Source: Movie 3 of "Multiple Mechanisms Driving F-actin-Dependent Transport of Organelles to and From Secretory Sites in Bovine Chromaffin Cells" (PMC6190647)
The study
The authors film cultured chromaffin cells from bovine adrenal glands by confocal microscopy, depolarise them with high potassium (59 mM KCl) to trigger secretion, and examine the F-actin cytoskeleton and organelles during stimulation.

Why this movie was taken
It is part of the tests of myosin II. One live cell, in an equatorial confocal plane, expresses EGFP-LifeAct (green, labels F-actin) and overexpresses the wild-type myosin II regulatory light chain tagged with DsRed (red); overlap looks yellow. A companion movie uses an unphosphorylatable form of the light chain. Single merged panel, opening with a text title card. An "S" in the frames, if visible, marks the stimulus. Playback is 5x accelerated. The methods give recordings of 60 s in total, with stimulation from 10 to 50 s; the exact frame interval, the temperature and a scale bar are not stated for this movie.

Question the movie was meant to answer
How, if at all, do the F-actin and the outline of a cell overexpressing wild-type myosin II light chain behave before, during and after KCl stimulation?

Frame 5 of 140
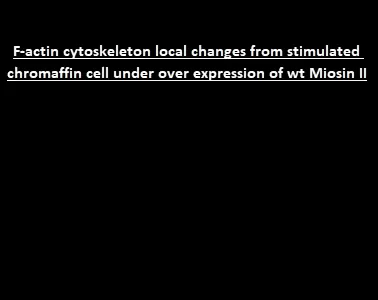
A chromaffin cell of the adrenal medulla stores catecholamines in dense-core granules and releases them when depolarisation opens voltage-gated calcium channels. Beneath its plasma membrane lies a dense F-actin cortex, known from other work to act both as a barrier to granules and as a track that carries and holds them near release sites. Myosin II works in this network: calcium-calmodulin activates myosin light chain kinase, which phosphorylates the regulatory light chain, letting the motor assemble into filaments and pull on actin. In these cells that contractility has been linked to granule movement and to the later steps of fusion.

Here the cell carries LifeAct to report F-actin and extra wild-type, phosphorylatable light chain tagged with DsRed. High KCl should depolarise it directly, bypassing the acetylcholine receptors, and raise calcium. The test is whether the cortex then thins, reorganises or contracts, and whether the cell outline follows; the unphosphorylatable companion asks if any response needs light-chain phosphorylation. LifeAct shows where filaments are, not the force on them, and the DsRed tag does not report phosphorylation.

No cell is visible yet, only the title card, so the resting state of the cortex cannot be judged. The card announces local F-actin changes, a claim the coming frames must support.

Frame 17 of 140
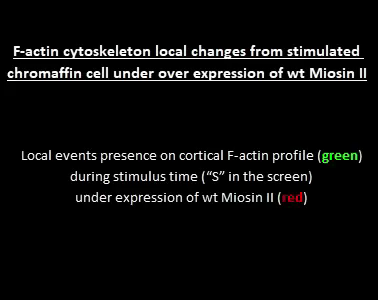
The cell is still not in view, so nothing can yet be said about its cortex at rest or under potassium. The card now says that local events appear in the cortical F-actin profile while the "S" is shown. That is the authors' reading, but it sharpens the test. High KCl bathes and depolarises the whole cell, so a patchy response would suggest that the cortex differs from place to place, perhaps in calcium-channel clustering, active myosin II or attachment to the membrane. A uniform inward pull would fit global contraction better. To count as evoked, an event should be absent or rarer before the "S", because resting cortical actin also turns over.

The card's "wt Myosin II" means the tagged regulatory light chain, not the whole motor, so its signal may include light chain not bound to heavy chains.

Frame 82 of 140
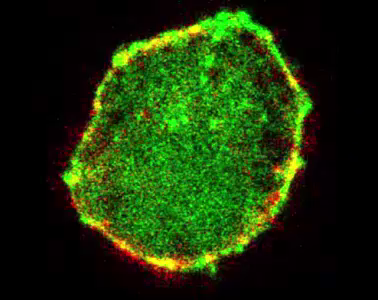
The chromaffin cell holds a continuous F-actin cortex, with LifeAct concentrated around its whole edge. No "S" is shown, so this is probably the resting state, although one frame cannot show whether the cortex is still.

Myosin light chain is enriched in the same rim but in patches: it overlaps LifeAct strongly along several smooth stretches and is sparse in the thick actin mass at one pole and the small spike at the opposite side. In other cells, branched or bundled actin in protrusions carries little myosin II, while the contractile cortex beside it carries more; a similar division probably exists here. The cell is angular, with actin-rich corners joined by flatter edges, as expected if cortical tension pulls between adhesions or protrusions. Overlap at this resolution does not prove binding or active force.

The cortex is therefore already uneven, so later local events must be compared with these patches. The large, smooth, round area toward the base, where light chain is scarcest, is almost certainly the nucleus. The brighter LifeAct clusters lie in the cytoplasm between it and the ruffled pole and may be internal F-actin over unbound probe. LifeAct-poor pockets just under the cortex probably mark organelles or actin-free cavities.

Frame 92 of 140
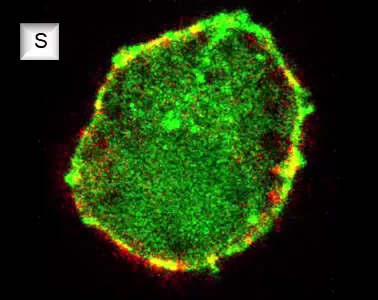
The cell has just entered the potassium stimulus, as the "S" appears, so the interval leading up to it is the resting baseline, about 10 s by the stated protocol. The cortex stays continuous and the overall outline holds, which suggests that cortical tension, adhesion and internal pressure are near balance. The light-chain-rich stretches also keep their positions, so the patchiness noted earlier is a lasting feature of the cortex.

Rest is not stillness, however. One blunt actin-rich corner on the flank sharpens into a short spike with little light chain, probably through local actin polymerisation, and the internal LifeAct clusters shift and regroup. These changes began before the "S", so similar small events later cannot be credited to potassium.

No evoked change is evident yet. In other cells, depolarisation and calcium entry take well under a second, but light-chain phosphorylation and contraction usually need seconds, so a delay would be expected.

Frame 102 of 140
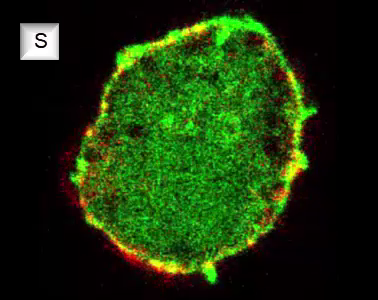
The cortex begins to remodel locally under potassium, after about five seconds in which the outline still holds, and without rupturing or contracting as a whole. The flank with little protrusion moves inward and dips more deeply between two actin-rich corners, while the opposite flank and base barely move. That fits a local pull or loss of adhesion better than global contraction, though the shift is only a few percent of the cell's width, and a small tilt or focus change could contribute.

Actin assembly probably dominates elsewhere. The small basal spike, whose length was steady at rest, grows step by step into a blunt, LifeAct-rich protrusion with light chain mainly at its base, and the flank spike lengthens. One corner patch spreads along the cortex, while the ruffled pole becomes smoother and gathers an inward knot. The internal LifeAct clusters fade or leave the plane.

Most light-chain-rich stretches keep their positions, but the signal thins unevenly, most along the lower part of the protruding flank, where the decline had already begun at rest. No motor is seen moving to the growing spikes. The delay suits calcium-driven activation of motors or actin nucleators, and the outline now moves more than it did at rest, but timing alone does not prove cause.

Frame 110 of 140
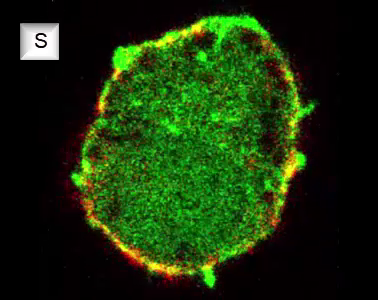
The cortex continues to remodel locally under potassium: its two spikes reach their greatest length about 14 s after the "S" appeared, and F-actin gathers into compact foci. The flank spike has nearly doubled its resting length before it starts to shorten, while LifeAct thins along the cortex between it and the ruffled pole; filaments may be turning over there or shifting out of the plane. At the corner beside the pole, LifeAct that had spread along the edge condenses step by step into a rounded knob, while the small protrusion on the dipped flank rounds up too. Myosin could be drawing filaments together, but light chain lies beside or at the base of these knobs rather than in them, so local polymerisation or membrane folding is equally plausible.

At the pole, the inward knot thins into a strand reaching into the cytoplasm, and a separate LifeAct spot nearby gradually brightens. It may be actin on an internalised membrane, though its detachment from the cortex is not seen.

Light chain is changing unevenly. It dims below the dip and along the lower part of the protruding flank, and its band between corner and pole starts to break into beads, while the dipped flank just below the corner keeps its signal. The area the cell covers stays within about 2% of rest, again arguing against global contraction. The internal clusters persist and regroup, so their earlier fading was not a lasting loss.

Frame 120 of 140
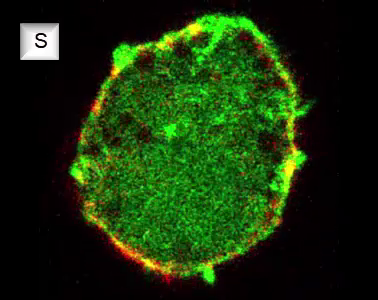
The cortex keeps remodelling locally under potassium, and the earlier inward dip is now reversing. The flank between the corner knob and the small protrusion below it moves outward and straightens, so the local pull has probably relaxed or internal pressure has pushed the membrane back; a slight focus change could add to this. The light-chain-rich stretch above stays in place, so the motor does not visibly leave as the dip fills.

Just inside the opposite flank, at the root of its spike, a faint ring of LifeAct forms over the last few seconds around a small LifeAct-poor spot that was there a few seconds earlier. Actin is probably starting to assemble around a compartment or membrane fold already beneath the cortex.

At the pole, the actin strand lengthens, bends and meets the nearby LifeAct spot, forming a hooked structure still rooted in the cortex. This weakens my earlier suggestion of actin on an internalised membrane: the spot was more likely part of a strand or membrane fold crossing the focal plane.

Both spikes shorten. The light-chain band between corner and pole is now a row of beads, although light chain remains strong on the flank below the corner; general bleaching alone would not dim one stretch and spare another. The cortex remains continuous, with no sign of global contraction.

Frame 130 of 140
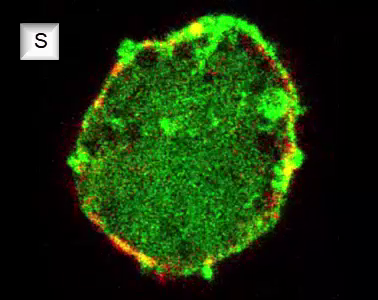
The cortex now builds a large local F-actin ring just inside the flank spike, the clearest local change so far under potassium. The faint LifeAct ring already present there brightens over successive frames, first on the side facing the cortex and the root of the spike, while its centre stays dimmer. Its diameter stays close to an eighth of the cell's width throughout, so actin is thickening around an object of fixed size rather than spreading outward from a point. The centre also brightens, as it would if actin lay above and below it, like a shell cut across.

The object may be a membrane infolding or a large compartment. Strong stimulation drives bulk endocytosis in nerve terminals, and in chromaffin cells F-actin is thought to pull membrane pits inward (PMC8931529). A fold or ruffle in the focal plane would look similar, and no detachment is visible. Light chain stays mainly in the neighbouring rim rather than filling the ring, favouring actin assembly over myosin-driven gathering, although motors at its edge could still pull.

The flank spike and basal spike both shorten, so actin may be moving from protrusion to ring, though nothing here tracks it. The polar strand stays rooted as its hook reshapes, and a short LifeAct streak appears inside the opposite flank. The compact internal cluster persists, but small companions appear only briefly. The cell outline changes little, again showing remodelling without global contraction.

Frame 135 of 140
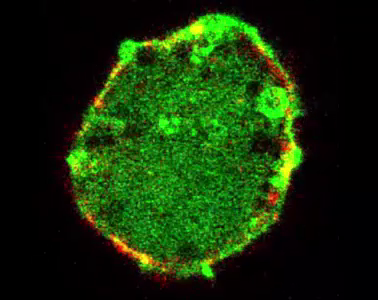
The potassium stimulus ends during this interval, as the "S" goes out, but the cortex does not immediately return to its resting pattern. If the 40 s stimulus spans about 40 frames, only a few seconds have passed. Calcium clearance, light-chain dephosphorylation and actin disassembly would probably take longer.

The flank actin ring completes itself: the side facing the cytoplasm, weaker until now, fills in, so LifeAct surrounds a dimmer centre on all sides. This closing begins before the stimulus stops, and the ring keeps its diameter. A closed shell favours actin around a membrane compartment over a solid aggregate. Without a membrane or fluid marker, however, bulk endocytosis remains a guess, and a fold or ruffle cut in cross-section is still possible. Light chain remains mainly in the adjoining rim, so any motor action there is probably from the side.

The polar strand shortens and breaks into clumps in this plane. Inside the opposite flank, the short LifeAct streak lengthens into a faint arc above a LifeAct-poor pocket, another site of assembly begun under potassium. The outline changes little, and the remaining light-chain foci hold their places: neither global contraction nor rapid relaxation is visible.

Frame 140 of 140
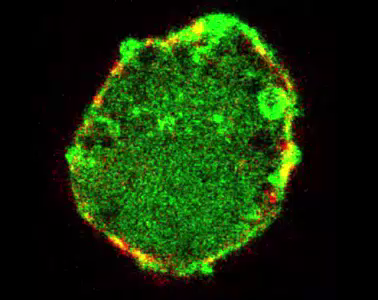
The cortex keeps remodelling in the few seconds after potassium is withdrawn, so actin assembly does not stop with depolarisation. Inside the flank with little protrusion, the LifeAct arc begun during the stimulus brightens and curves around a LifeAct-poor pocket that was already there. Actin may be assembling on the surface of a membrane compartment or fold, a guess this plane cannot settle. The ring inside the opposite flank persists and keeps its size and round shape, with a dimmer centre and light chain still mainly in the neighbouring rim. Its persistence makes a brief ruffle less likely, but not a stable fold.

The basal spike flattens into a blunt nub, back to about its resting length, while the compact internal cluster loosens and smaller spots change around it.

The cell now covers only 3-5% less area than at rest, so this cell shows local actin remodelling without global contraction or cortical loss. Light chain has become more unequal: several stretches have lost over a third of their signal, while others have kept nearly all of it. Local redistribution or edge movement would explain that better than bleaching alone. The ring formed during stimulation, but one cell, a short baseline and a short recovery cannot prove that potassium or myosin II caused it.

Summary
A chromaffin cell's F-actin cortex restrains and guides secretory granules. Depolarisation lets in calcium, which can activate myosin II through light-chain phosphorylation. The "S" spans frames 92–132, matching the stated 40 s, so one frame is about one second.

At rest (frames 82–91, about 0–10 s), the cortex was continuous, light chain was patchy, and a spike and internal clusters were already changing. Under potassium, the outline held for about five seconds. One flank then dipped inward, both spikes grew to a peak near frame 106 (about 24 s), and LifeAct condensed into a corner knob by frame 110 (about 28 s). The dip refilled from about frame 115, while the polar actin strand lengthened and the spikes shortened. A faint actin ring formed inside the protruding flank by about frame 120 (38 s). It brightened at constant diameter, closed before the "S" went out, and lasted to frame 140 (about 58 s). An arc begun near frame 128–130 came to border a pocket opposite. Light chain grew more uneven: some stretches lost over a third of their signal and one broke into beads, while others kept theirs.

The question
Before KCl, the cortex and outline were largely stable: the edge moved by less than 1% of the cell's radius. During KCl, F-actin remodelled in places, with knobs, spikes, a strand and the ring, and the edge shifted by 2–3% of the radius on average. The outline dipped and recovered locally, without obvious global contraction or cortical loss; area fell by only 3–5% over the whole recording. Afterwards, remodelling continued and the resting pattern did not return.

The movie answers the descriptive question, with a short recovery and possible focus drift as limits. Comparison helps with cause. In the companion cell with unphosphorylatable light chain, the edge shifted about 0.5% of the radius by 10 s and 1.2% by 40 s of stimulus, less than half as much. A cell with no added light chain (22 °C) began to change after a similar delay, so overexpression is not required. This supports a need for light-chain phosphorylation, but with one cell each, which also look different at rest, it does not prove it.

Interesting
First, the ring formed around a small LifeAct-poor spot seen seconds earlier and thickened without changing size, and an arc later bordered a second pocket. In another movie of this study, a ring also forms at the cortex during stimulation, around a dark hole with an NPY-labelled vesicle on its rim, but there the hole closes. The rings may be actin shells on endocytic or other compartments. I am confident of the shapes but not of the membrane. Z-stacks with a membrane dye and extracellular dextran, with and without dynamin or Arp2/3 inhibition, would separate compartments from folds.

Second, beside the lower protrusion of the ring-bearing flank, LifeAct gathered on both sides of a light-chain-rich stretch (frames 120–140). Contractile cortex and new actin assembly may occupy separate zones. The segregation is fairly clear; its cause is not. Imaging Arp2/3, heavy chain and phosphorylated light chain would test it.

Third, between the corner knob and pole, the edge became concave while its light-chain band broke into beads and lost about a third of its signal (compare frames 82 and 130). The neighbouring flank kept its light chain, so bleaching alone does not explain it; local pulling, motor redistribution or focus could. My confidence is moderate for the change and low for the cause. Ratiometric volume imaging with blebbistatin and the unphosphorylatable form would help.

